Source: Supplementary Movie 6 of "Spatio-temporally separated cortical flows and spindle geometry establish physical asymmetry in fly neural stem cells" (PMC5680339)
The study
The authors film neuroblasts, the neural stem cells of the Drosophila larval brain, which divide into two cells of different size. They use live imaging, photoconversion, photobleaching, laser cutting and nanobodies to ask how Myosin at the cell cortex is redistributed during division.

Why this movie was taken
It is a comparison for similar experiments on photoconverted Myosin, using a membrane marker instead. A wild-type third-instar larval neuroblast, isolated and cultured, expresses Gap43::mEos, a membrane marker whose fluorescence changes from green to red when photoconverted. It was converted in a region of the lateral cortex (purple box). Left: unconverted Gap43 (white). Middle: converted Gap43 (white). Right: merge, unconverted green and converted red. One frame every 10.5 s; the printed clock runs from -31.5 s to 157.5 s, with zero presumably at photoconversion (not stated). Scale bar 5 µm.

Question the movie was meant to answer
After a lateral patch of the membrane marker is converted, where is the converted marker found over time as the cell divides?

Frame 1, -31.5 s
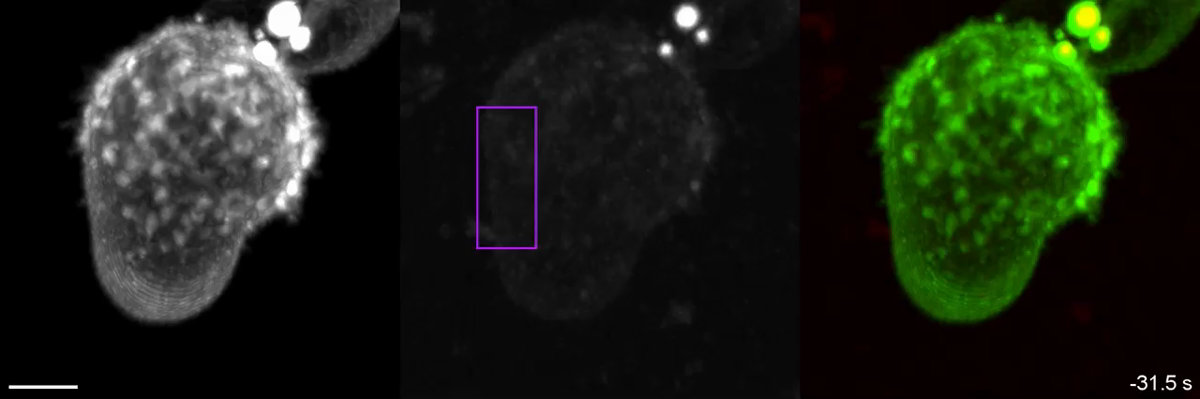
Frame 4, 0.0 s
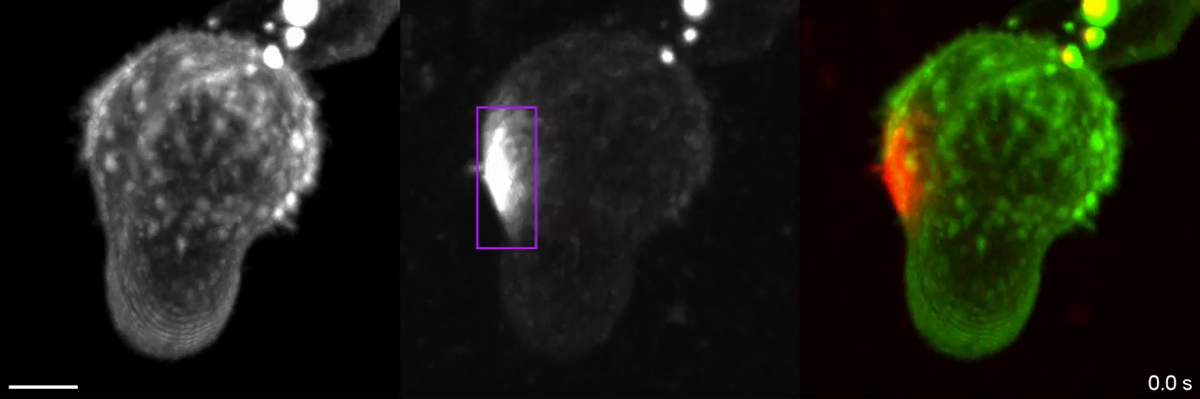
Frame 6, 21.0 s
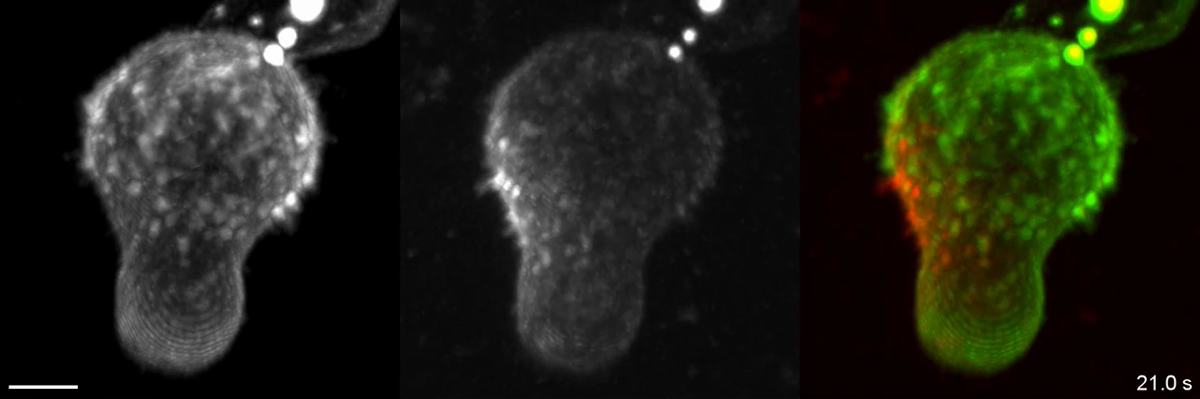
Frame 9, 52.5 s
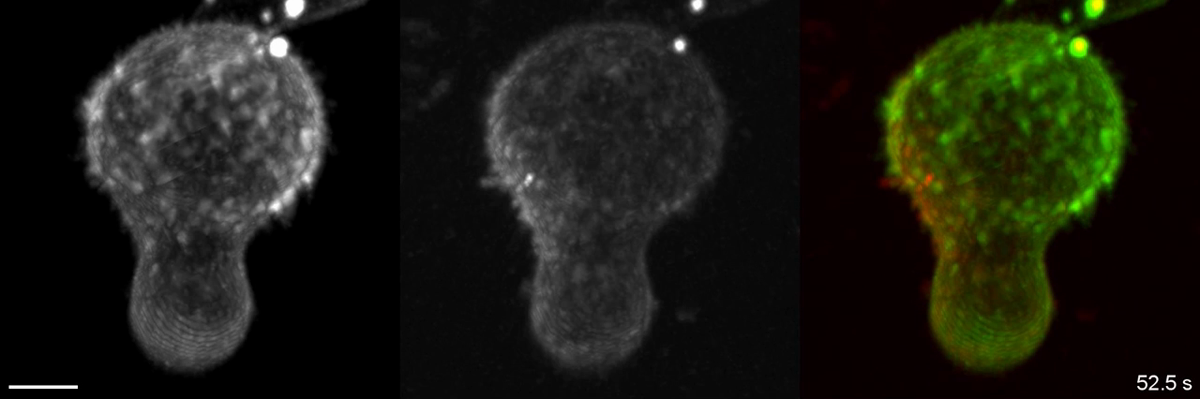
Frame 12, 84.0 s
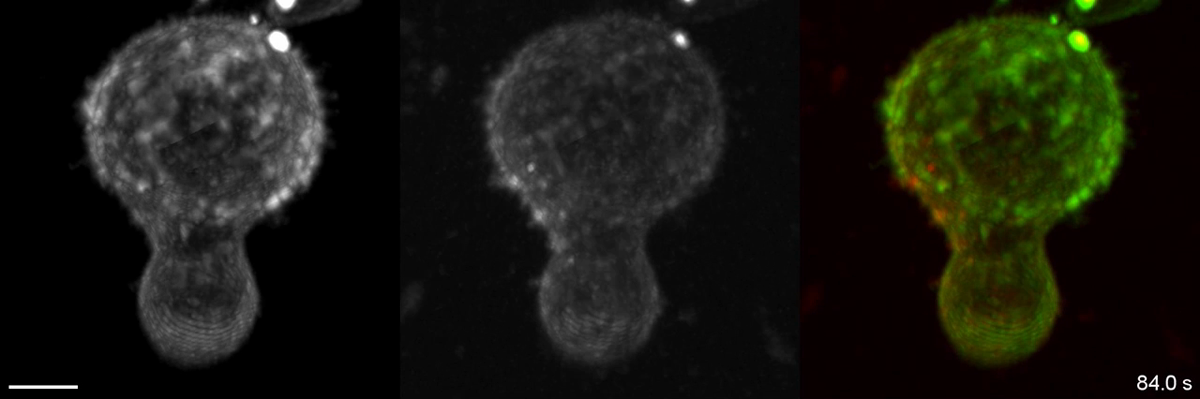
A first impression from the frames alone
Spots keep their own conversion state: unconverted spots persist in converted membrane, and converted spots persist after the membrane around them has mixed. Seen: at 0-21 s several Gap43-rich spots in and just beside the converted zone look less converted than the smooth membrane between them. At about 31-84 s a few compact spots on the flank look more converted than their surroundings. The deviation goes both ways, so more signal from stacked membrane does not explain it well, because stacking alone should not change the converted fraction. Inference: the spots exchange Gap43 with the surrounding membrane more slowly than the smooth membrane mixes. They could be microvilli or folds with narrow bases, sub-membrane vesicles, or domains that retain Gap43. If so, the neuroblast surface contains many small slow-exchange compartments, which could explain the long-lived step in converted fraction across the cell. Caveat: the view appears to be a projection, so an unconverted spot may lie at another depth than the converted membrane it overlaps.

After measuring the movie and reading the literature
A few converted membrane spots mix slowly
After part of one fly neural stem cell's membrane marker was switched from green to red, two tracked red spots and one thin protrusion stayed redder than the membrane around them for about one to two minutes, but bright spots on the far side took up red without a measurable delay.

The first limit is that the deciding tests cannot be run: these are projections, with no separate planes, no single-spot bleaching and no vesicle marker. The one general test I could run went against the reader's generalisation.

The neuroblast surface is studded with bright Gap43 spots. After correcting a 2 px offset between panels, I compared spots with rings of neighbouring membrane. Two of three tracked red spots in this one cell stayed redder than their ring: one for 95 s, at about 1.4 to 3 times, often without any green excess; one for at least 52 s. Two to five such spots are present per frame, against zero or one on the far flank. The unconverted half is weaker. Spots read low in red even before conversion, and only one of three tracked green spots stays clearly below its own earlier value, to 31 s; counts of green spots barely exceed the far flank.

If bright spots in general were slow compartments, far-side spots should lag as red arrives. They do not: best lag 0-5 s, against about 30 s in the mid region and 90 s or more on the converted flank. A steep gradient and overlap of depths could produce much of the flank effect, since ROIs were chosen in planes and the whole volume was then scanned.

One structure escapes overlap: a thin protrusion outside the outline that stays red with almost no green beside an edge that mixes, though its automatic track dips at frames 12-14 and its attachment is unresolved. Display clipping exaggerates its purity. In Movie 5, apical protrusions hold red for tens of seconds, lateral ones keep pace with the edge at first, and one spot stays redder in 13 of 14 frames, with uncertain linking.

My reading is mixed: a few almost fully converted structures that exchange slowly, plus ordinary green protrusions overlaid by projection. That the compact red ones are vesicles is inference, from red without green, from red specks that appear away from the patch within one frame, and from spine recovery times of seconds. No mechanism was tested.

The source paper says only that Gap43 spreads; Supplementary Fig. 2 shows both cells without comment on spots. The nearest paper opened describes the same kind of neuroblast protrusions, also with GAP43, without exchange measurements in the passages I read. What remains new is small: a few structures in one cell, partly echoed in a second, that keep their converted marker for one to two minutes.

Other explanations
(a) Bright spots in general are slow-exchange compartments, as the reader proposed: about 8%. For: flank slope recovers only by about 126 s. Against: no far-flank lag; 2 of 3 tracked green spots are not clearly below their own pre-conversion ratio beyond frame 4-5; Movie 5 lateral protrusions track the edge at frames 4-8, left 0.24/0.25, 0.50/0.33, 0.43/0.39, 0.53/0.53, 0.62/0.56, noisy afterwards.
(b) Depth overlap plus a steep regional gradient explains all spots of both signs: about 30%. For: projections; ROIs chosen in planes, volume scanned at 0.65 um; D and E lie inside the box yet stay green. Against: the external protrusion; red A persisting when its ring has fallen to about 0.8-0.9.
(c) Channel offset, saturation, clipping or bleaching explains the red spots: about 7%. The offset is 2.4 px against spots about 10 px and was corrected; A persists after saturation has mostly gone. Clipping does exaggerate the redness of dim protrusions.
(d) Other or undecided: about 5%. For the protrusion alone, debris or a severed fragment is about 15-20%: it is dark in red before conversion and moves with the cell, but its attachment is not resolved.

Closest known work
Nearest: PMC10331462 (opened by passages): apical protrusions 0.7-1 um in mitotic neuroblasts, also seen with GAP43, lost after anaphase onset, and protrusions at the furrow. Same structures; the passages returned measure no exchange. PMC8174105 (opened by passages): neuroblast membrane domains and filopodial extensions, some small vesicle-like signals; movement, not exchange.
PMC6679585 (opened by passages): worm zygote membrane domains are filopodia, with brightness explained by topology. PMC4262254 (opened by passages): spine necks with septin slow recovery of membrane-bound markers, on a scale of seconds.
PMC6325064, PMC7443568 (not opened): topography distorts apparent diffusion.
Left as new: only that, in one neuroblast (with partial support from a second), a few Gap43 structures keep a higher converted fraction for 1-2 minutes.

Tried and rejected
A check first suggested that far-side red rises only in smooth membrane; checks went against this and it was dropped. In the first version I called the unconverted spots confirmed; set against their own pre-conversion values only D holds, so that is withdrawn. A check spot medians are selection-biased on both sides. In Movie 5 the spot medians are as high in unconverted regions as in converted ones, so they do not discriminate; its apical lag fits 10-15 s and its far region has almost no pre-conversion slope, so no usable lag. Some a check rows are mask failures. Texture persistence at frames 8-14 in the flank is only partly above a shifted null (0.60-0.72 against 0.33-0.43). Not run: hand tracking of the external protrusion and a count of all external protrusions by state.

